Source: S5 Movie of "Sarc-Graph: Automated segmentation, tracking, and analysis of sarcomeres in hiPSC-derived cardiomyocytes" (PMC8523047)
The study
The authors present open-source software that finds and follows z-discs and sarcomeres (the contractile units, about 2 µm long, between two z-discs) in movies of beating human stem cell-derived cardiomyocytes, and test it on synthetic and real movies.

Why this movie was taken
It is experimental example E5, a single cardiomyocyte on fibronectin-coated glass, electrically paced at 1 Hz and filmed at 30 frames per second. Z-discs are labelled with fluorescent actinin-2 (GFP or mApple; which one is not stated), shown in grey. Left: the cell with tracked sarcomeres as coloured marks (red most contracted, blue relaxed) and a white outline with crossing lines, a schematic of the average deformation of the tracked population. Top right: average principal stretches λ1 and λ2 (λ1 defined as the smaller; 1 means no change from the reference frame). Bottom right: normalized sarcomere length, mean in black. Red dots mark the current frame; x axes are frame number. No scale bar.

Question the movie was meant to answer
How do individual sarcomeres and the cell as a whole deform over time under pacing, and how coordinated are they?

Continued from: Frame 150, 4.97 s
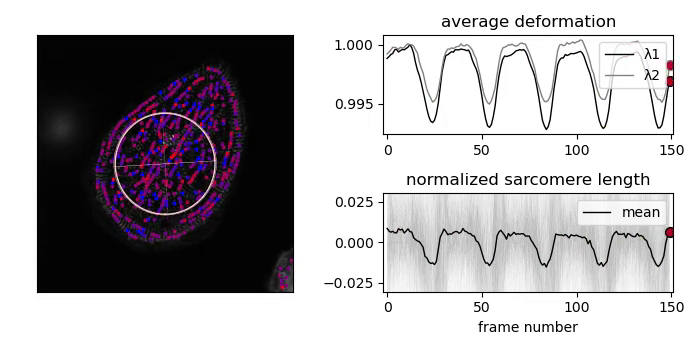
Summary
This cardiomyocyte contracts through sarcomeres in series along curved marginal and interior myofibrils. Pacing presumably raises calcium and recruits crossbridges; adhesions, titin and other elastic elements resist shortening and then restore length. Five systoles begin near 0.45, 1.45, 2.45, 3.45 and 4.45 s and peak near 0.80, 1.80, 2.80, 3.80 and 4.8 s. Each shortens sarcomeres about 2% on average but the tracked population only about 0.5–0.7%, so other segments probably stretch between adhesions.

Shortening takes about 0.35 s and gains directionality late. Central sarcomeres contract early while those toward the nearer long margin lengthen; then the centre becomes relatively long as surrounding sarcomeres shorten (0.63–0.70, 1.60–1.67, 2.64, 3.60–3.67 and 4.60–4.70 s). During relaxation, many interior sarcomeres yield beyond their resting length while slanting central myofibrils stay short (0.93, 1.93, 2.94, 3.94 and 4.94 s). Mean sarcomere length recovers within about 0.2 s of peak; population stretch lags. The opening frames probably show an unrecorded beat's ending, and recording stops during the fifth recoil at 4.97 s.

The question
The movie answers much of it. The average response is clear: sarcomere length and both principal stretches follow the 1 Hz pacing with similar amplitude for five beats. Individual sarcomeres are only loosely coordinated, but each place repeats its own behaviour: local length traces correlate at about 0.53 with the same place in other beats, but only 0.14 with other places in the same beat. Most sarcomeres shorten near peak, some lengthen, and marginal ones shorten less than half as much as interior ones. This resembles stem cell-derived cardiomyocytes on gels, where differences between sarcomeres became more static as the substrate stiffened [PMC13574337]. Limits remain: these correlations come from the displayed marks rather than exact lengths, and localisation error is sizeable against 2% shortening. The stretches describe the tracked population, which may include a corner of a neighbouring cell, not the cell's outer edge.

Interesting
1. Central sarcomeres contract first, then lengthen while others shorten. Stronger, later neighbours may stretch weaker, early-activating sarcomeres. I am confident of the recurrence, less of the cause. Simultaneous calcium imaging and z-disc tracking, with local laser cutting of neighbouring myofibrils, would separate activation timing from mechanical loading.

2. Sarcomere length recovers before population stretch. About 0.13 s after peak the mean has regained roughly two-thirds or more of its shortening, but the typical sarcomere and the smaller stretch only about half to two-thirds, because 12–16% of sarcomeres are by then strongly lengthened. Internal redistribution therefore probably explains much of the lag. The smaller stretch also creeps upward into diastole, perhaps through viscoelastic recoil, though drift could contribute. Faster imaging, raw displacement analysis and softer substrates or microtubule depolymerisation would test this.

3. Average relengthening is faster than shortening, although cardiac twitches often relax more slowly than they rise. Slow calcium release, or abrupt yielding of weak sarcomeres as in isolated myofibrils [PMC7932984], could explain this. I am confident of the asymmetry in these traces, but not of its mechanism. Calcium transients, traction force microscopy and a low-dose myosin inhibitor would help distinguish them.

